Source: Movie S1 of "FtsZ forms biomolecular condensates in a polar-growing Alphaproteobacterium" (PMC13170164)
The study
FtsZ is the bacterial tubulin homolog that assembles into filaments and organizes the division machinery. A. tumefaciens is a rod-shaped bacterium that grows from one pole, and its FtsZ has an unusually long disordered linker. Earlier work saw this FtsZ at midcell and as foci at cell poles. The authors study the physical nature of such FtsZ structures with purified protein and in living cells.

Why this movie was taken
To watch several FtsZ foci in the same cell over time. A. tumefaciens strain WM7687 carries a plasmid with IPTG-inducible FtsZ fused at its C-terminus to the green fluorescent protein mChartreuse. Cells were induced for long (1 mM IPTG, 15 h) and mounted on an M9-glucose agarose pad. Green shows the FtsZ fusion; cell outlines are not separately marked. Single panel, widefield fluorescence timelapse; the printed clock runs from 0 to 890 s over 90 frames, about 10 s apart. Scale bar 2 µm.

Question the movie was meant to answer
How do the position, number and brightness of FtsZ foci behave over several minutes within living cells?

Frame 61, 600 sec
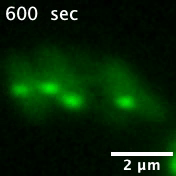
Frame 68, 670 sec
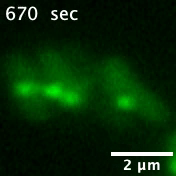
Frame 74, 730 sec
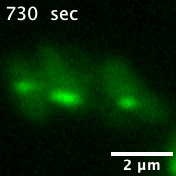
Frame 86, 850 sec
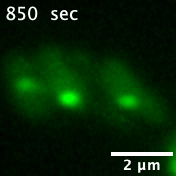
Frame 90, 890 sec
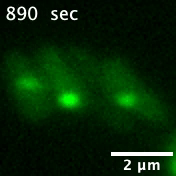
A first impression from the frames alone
Second coalescence passes through an elongated intermediate to a compact, brighter focus. Seen: two peaks close up between 610 and 680 s, become one bar near 710-730 s, shorten by about 790-810 s, and stay compact to 890 s with a core near the display limit although the field has bleached. Inference: this independent event repeats the sequence seen in the furthest cell (contact, bar, compact body), so shape relaxation may be a material property rather than chance. The contact stall is shorter here, so fusion delay varies between bodies or cells.

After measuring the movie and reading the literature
Two FtsZ spots merge into one brighter spot
In one Agrobacterium cell two glowing FtsZ spots draw together over about two minutes and become a single brighter spot, an event the paper itself labels "c + d become cd" in Figure 4A, but the spots are too small for the microscope to show whether they relax in shape like liquid drops.

What cannot be tested here comes first: this movie has no membrane dye and no depth, and the spots are as small as the blur, so neither a shared cell nor a liquid material property can be shown.

What is seen is clear. Two FtsZ spots stand apart until about 700 s, form a bar at 710-740 s, and are one compact spot from about 790 s to the end. Fits place them 0.88 µm apart at 570 s, 0.55-0.71 µm from 610 to 700 s, and about 0.3 µm by 750 s. The core becomes brighter than either parent although the cells are fading. The summed light in a fixed window falls 9-13%, against 6-8% for the group, so signal is concentrated, not gained. Closeness to the display limit carries little weight, because the first frame has more near-saturated pixels.

Is it shape relaxation? The finished body is no larger than one unfused focus. During the bar, two approaching spots and one continuous elongated body fit equally well. The 42 s decay is therefore not a viscosity measurement, and work on purified droplets warns against reading tension from fusion times.

The stall claim is weak. The fitted pause is about 90 s here and 240 s in the far-right cell, but that is two events, contact is not shown, and in the second cell the two-spot fit keeps winning even after a single spot is seen.

Could it be overlap? The authors' outlines put d and the product in one cell, with c's parent streak on its border. Both pairs that became single in this movie stayed so, for about 100 and 500 s. Against this, in Movie S2 one pair looks single at 320-330 s and then separates, and another forms a bar and later shows two spots. One bright spot alone is not proof of fusion. The authors label four lasting merges in that movie, two of which I saw pass through a bar; Movie S3 shows filaments instead.

The event is already in print. Figure 4A shows c and d at 650-750 s and cd at 800 s, and the text says foci migrate and coalesce into stable foci, as expected of condensates. The other figures and supplement pages viewed add localization, capture, recovery after bleaching and hexanediol, but no fusion kinetics. The observation is confirmed for one event, is ordinary for this paper, and its added material-property reading is not supported at this resolution.

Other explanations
1) Foci in two cells overlapping in projection (about 8%). For: c's parent streak lies on a drawn cell border; near-additive light is also what overlap gives. Against: coincidence for about 100 s; product inside one outline.
2) Two foci in one cell stacked along the optical axis, not fused (about 12%). For: Movie S2's d-e pair becomes one bright spot at 320-330 s (amplitudes 71/268) and two again (139/209 at 340 s, 162/167 at 360 s). Against: no re-separation of c-d in about 100 s or of a-b in about 500 s.
3) Focus change or display scaling. Against: left focus and ab do not brighten in step; group light falls steadily. Rejected as the cause; peak clipping remains.
4) Filament or bundle sliding and compaction (a mechanism within joining, not excluded). For: foci turn into filaments in Movie S3. Ripening: both spots keep comparable amplitude until below about 0.4 µm, against it, but FRAP half-life of 5.8 s means exchange is fast enough to contribute.

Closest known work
PMC13170164 (source, opened: passages and figures): same event, same movie, same coalescence reading; what is left over is only my numbers and the resolution caveat. PMC10307791 (passages opened): PomY condensates that act on FtsZ fuse in vitro; different protein and organism. PMC8514506 (passages opened): purified droplets of 3 µm radius fuse in about 0.03-1.8 s, and deducing tension from fusion time is called unreliable; bears on the proposed viscosity/tension ratio. PMC5900048 (passages opened): A. tumefaciens FtsZ-GFP timelapse every 5-10 min, rings and foci, no merging in the passages read. PMC9512792 (search abstract only): PopZ condensate material properties.

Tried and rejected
Free multi-spot Gaussian fits suggested a 25% light loss, but parameters ran into bounds and blended with the left focus; the aperture gives 9-13%. Tau for a-b ranged from 15 to 94 s with the chosen start, so relaxation times are not compared. Two-spot separations after merging (c-d after 790 s, a-b after 360 s) are spurious (the simulation at zero separation returns 0.34 +/- 0.24 µm). My earlier thought that two spots explain the bar better was tested and is a tie at 720-780 s. Size-dependence not attempted: bodies unresolved.

